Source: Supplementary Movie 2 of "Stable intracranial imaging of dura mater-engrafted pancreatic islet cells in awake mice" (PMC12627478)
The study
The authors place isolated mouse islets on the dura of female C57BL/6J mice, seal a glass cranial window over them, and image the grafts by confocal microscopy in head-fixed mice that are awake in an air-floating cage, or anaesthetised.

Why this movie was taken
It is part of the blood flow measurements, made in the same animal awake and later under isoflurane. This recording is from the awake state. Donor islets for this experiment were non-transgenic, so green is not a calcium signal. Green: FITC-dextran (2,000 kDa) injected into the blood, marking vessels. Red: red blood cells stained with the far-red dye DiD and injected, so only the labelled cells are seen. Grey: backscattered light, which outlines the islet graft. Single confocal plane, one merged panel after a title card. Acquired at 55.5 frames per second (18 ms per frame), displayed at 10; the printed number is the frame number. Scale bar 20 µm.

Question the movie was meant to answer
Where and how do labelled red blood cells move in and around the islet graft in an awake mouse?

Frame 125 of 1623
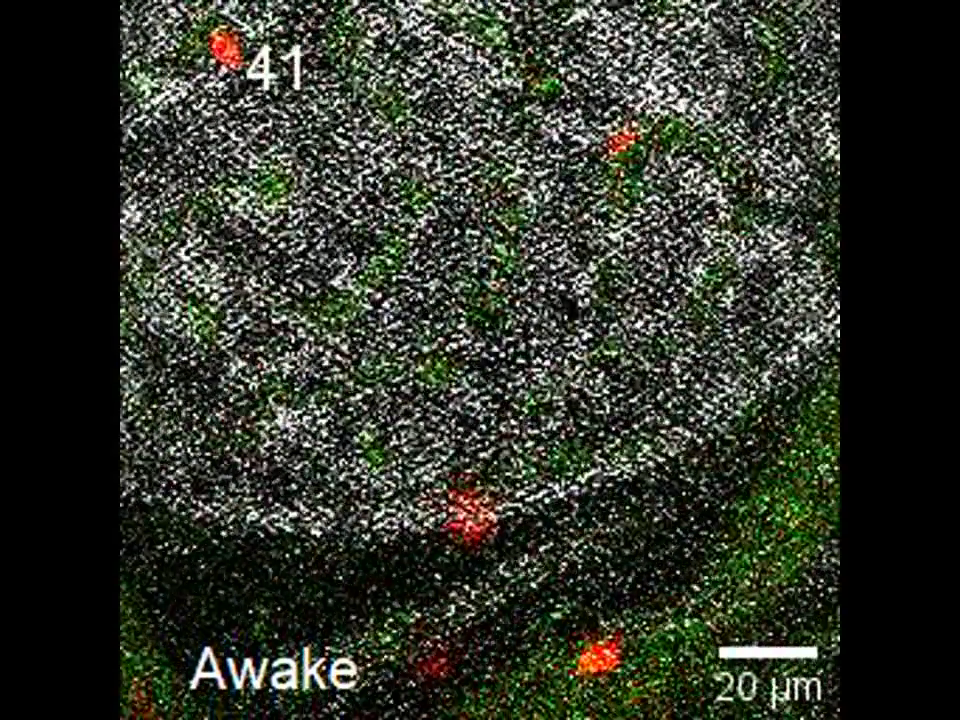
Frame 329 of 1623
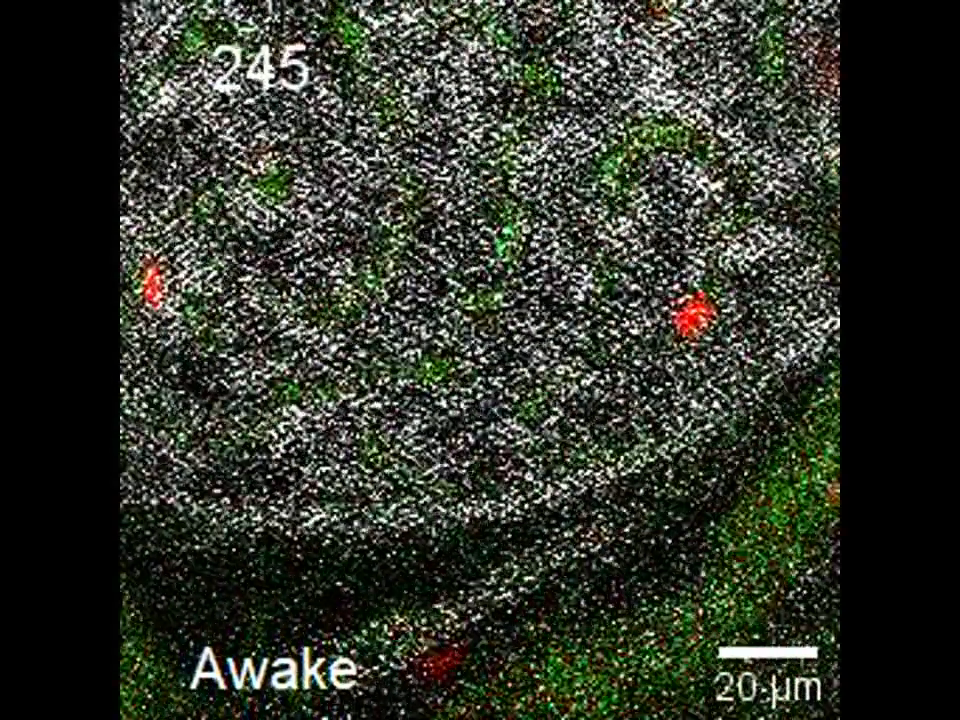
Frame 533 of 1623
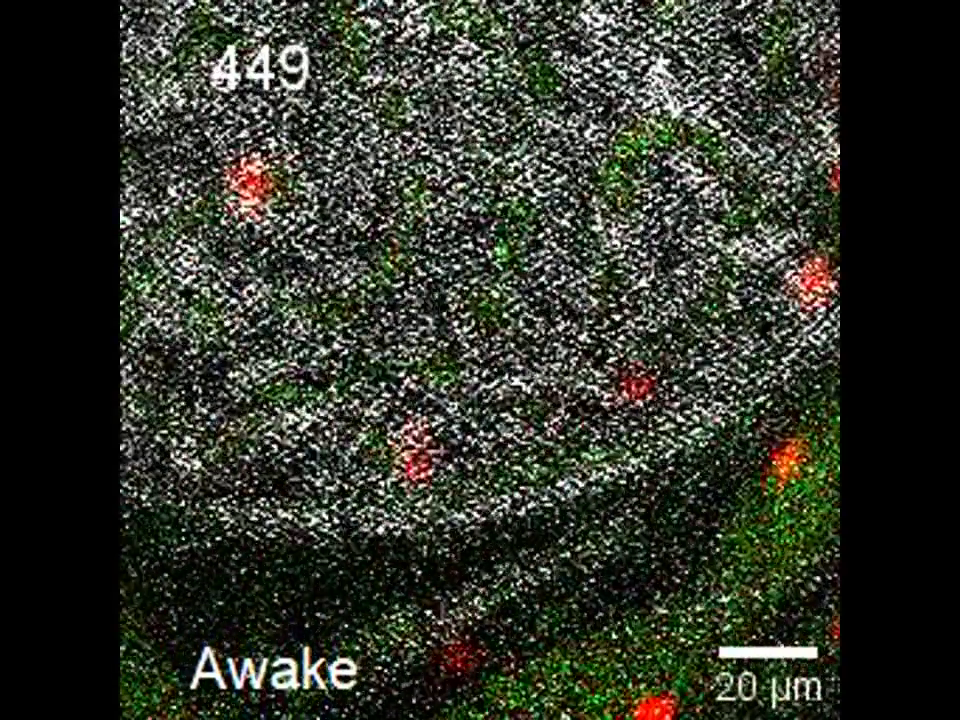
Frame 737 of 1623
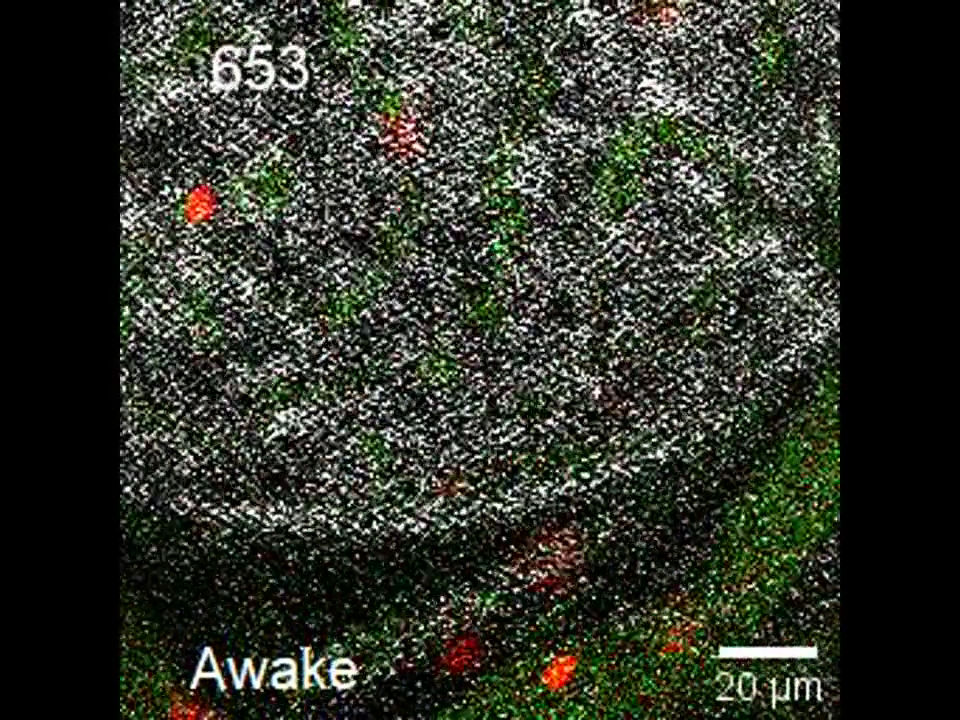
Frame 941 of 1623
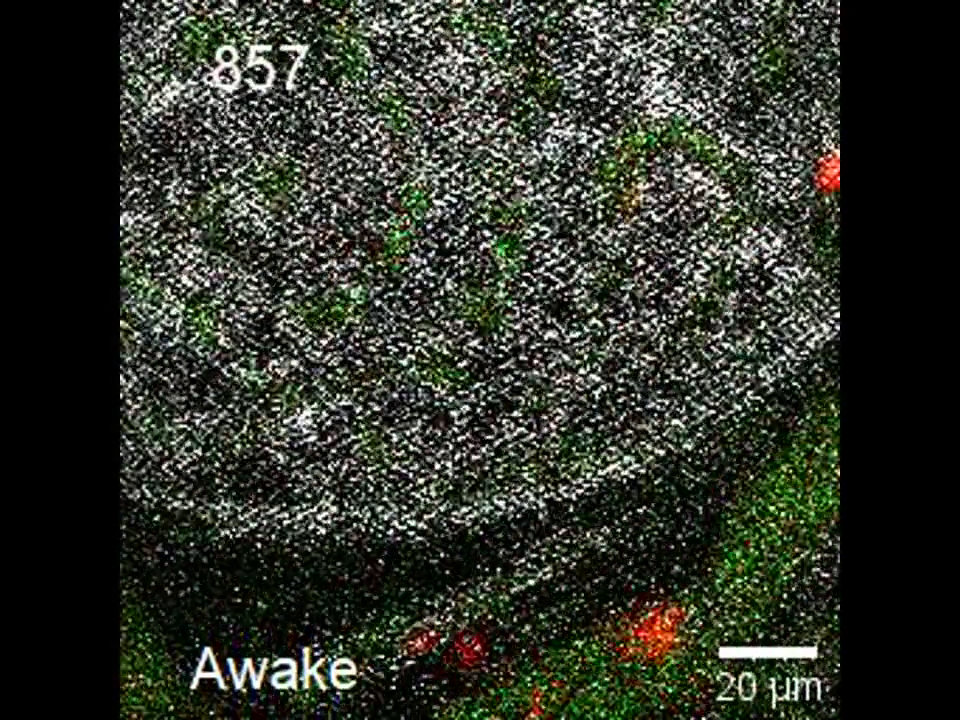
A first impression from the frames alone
A red cell stalls for about 1.7 s, at a bend where other labelled cells are also caught in the same position. Seen: a labelled cell holds its place from counter 554 to 647, jumps about 17 µm, pauses again until about 668, then slides off at up to about 0.15 mm/s while other islet capillaries keep flowing. The shown frames add that a labelled cell at counter 335 has almost the same position and the same elongated, tilted shape as the stalled cell at 566 and 611, and cells also lie at or near the bend at 380 and 449. Inference: this may be a geometric bottleneck where cells are squeezed and slowed, so the stall would be a site property and not a random event. Adhesion or an unlabelled leukocyte downstream remains possible, and the second pause favours resistance further along.

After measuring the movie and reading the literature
One capillary stalls; its bend traps no others
In an islet graft in one awake mouse, one capillary stopped once for about 1.8 seconds, and because all 27 other sightings of marked red cells at the same bend were over within two samples (about 0.1 second), the bend itself is not a trap.

What could not be tested comes first. There is one stall, in one plane of one awake recording, with no leukocyte label and no depth stack. The cause is therefore open.

The first reader saw a labelled red cell stop at a capillary bend in an islet graft and proposed that the bend traps cells. The stop is real; the trap is not supported.

Movie 1 is the same recording without the grey channel, so I measured there, one sample per 54 ms. The cell holds within about 1 um for 33 samples, about 1.8 s. It moves on about 18 um, pauses again for about 0.3 s, and crawls away at 0.04 to 0.13 mm/s. An ordinary cell crosses at about 0.5 mm/s. All three control capillaries still carried labelled cells, though slightly fewer than usual.

The stated refuter was that other cells cross the bend normally. They do: 27 of 27 other sightings within 5.4 um last one or two samples. The look-alikes at counters 335, 380 and 449 were passing.

The plasma dye adds something. Downstream, bright plasma ends at a dark stretch about 6 um long, some 20 um beyond the bend, and this altered pattern persists through the stall (correlation 0.71 against 0.04 at other times). The dark stretch creeps about 2 um in a second and clears by 721-724, before the labelled cell clearly shifts at 727. The labelled cell then crawls over that stretch, where 12 of 12 other sightings are single samples.

My reading is a one-off branch stall with resistance probably downstream, perhaps at an unlabelled leukocyte or stiff red cell. Seen: the stop, the dark stretch, the order of release. Inferred: that it is a cell and the cause. A still column with balanced pressure would also show dark unlabelled cells, and motion in depth is invisible.

Several measurements go against me. Temporal spread of the dye did not fall. My freeze score was not specific: one isoflurane capillary scored higher, without a clear dark stretch by eye. Possible repeats in the same branch barely leave the ordinary range.

The one independent recording, isoflurane in another field, has no dwell above 270 ms; it says nothing about anaesthesia.

Fig. 3 and the passages I read report velocities of moving cells and no stalls. The nearest known work, in mouse cortex, finds mostly brief stalls (PMC10495839; PMC12340613). My searches found none described in islet grafts. What is left as new is one such event in a new tissue.

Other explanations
1. Narrowing at the bend (first reader). For: the cell stopped there, tilted and elongated. Against: 27 of 27 other sightings last at most two samples; the altered plasma pattern extends downstream. About 0.08.

2. Balanced pressure across a network branch, no plug. For: other branches flow; flow returns fully; a red cell in a still column would look the same; labelled-cell counts elsewhere are slightly lower in the stall. Against: the dark stretch creeps and clears first, and the cell stops again. About 0.2. Not testable without upstream and downstream flow.

3. The labelled cell itself adheres or is stiffened by labelling. For: cells were withdrawn, dyed and centrifuged; it stopped twice. Against: the dark stretch ahead persists and clears before it moves. About 0.07.

4. Wall or pericyte constriction downstream. For: weak slow episodes at the same stretch. Against: 12 of 12 other sightings there are single samples, so not a fixed narrowing; a transient one is untested. About 0.1, part of the downstream 0.65.

5. Artefact. No near-identical successive frames in Movie 1 (same test not completed for Movie 2 or 3), printed counters advance, neighbouring capillaries change. Below 0.02.

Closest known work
Nearest: PMC10495839 (opened in passages), mouse cortex, stalls defined as stationary red-cell shadows for two or more frames, most under 8 s. Same: brief stop and restart of a capillary. Differs: cortex, about 200 capillaries watched per volume, rates measured. Left as new: one such event in an islet graft.
PMC12340613 (opened in passages): mostly brief stalls in awake and anaesthetised mouse cortex lower capillary oxygen. Not islet.
PMC8962364 (opened in passages): pericyte loss and leukocyte-endothelium interaction raise cortical stalling. Related to rival 4 and to the leukocyte idea.
PMC8142941 (opened in passages): labelled red cells tracked in native mouse islets under ketamine/xylazine; search words stall, stop and intermittent gave no passage on stalls.
PMC9259887 (title and opening only, a check, not opened): islet pericytes and local blood flow velocity.

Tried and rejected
1. Whole-field single-pixel freeze index: flagged hundreds of places, including the printed digits. Not used.
2. Path-based freeze score on 8 other awake and 8 isoflurane capillaries: went against specificity, with i7 (isoflurane, 1324-1339) at 3.43 above the stall's 2.68, and awake E at 1.87 and H at 1.78. Averaged images of i7, E, i1 and H show brightening or plasma filling without a clear stationary dark stretch, a judgement by eye.
3. Temporal spread of green: did not fall in the stall (7.5 against 7.2).
4. Recurrence of the plasma/dark pattern: weak; my earlier 'same stretch slows repeatedly' is withdrawn.
5. Burst of labelled cells after the stall (805-871) as queue release: not tested, not claimed.
6. A check returned nothing; rerun in part as a check.

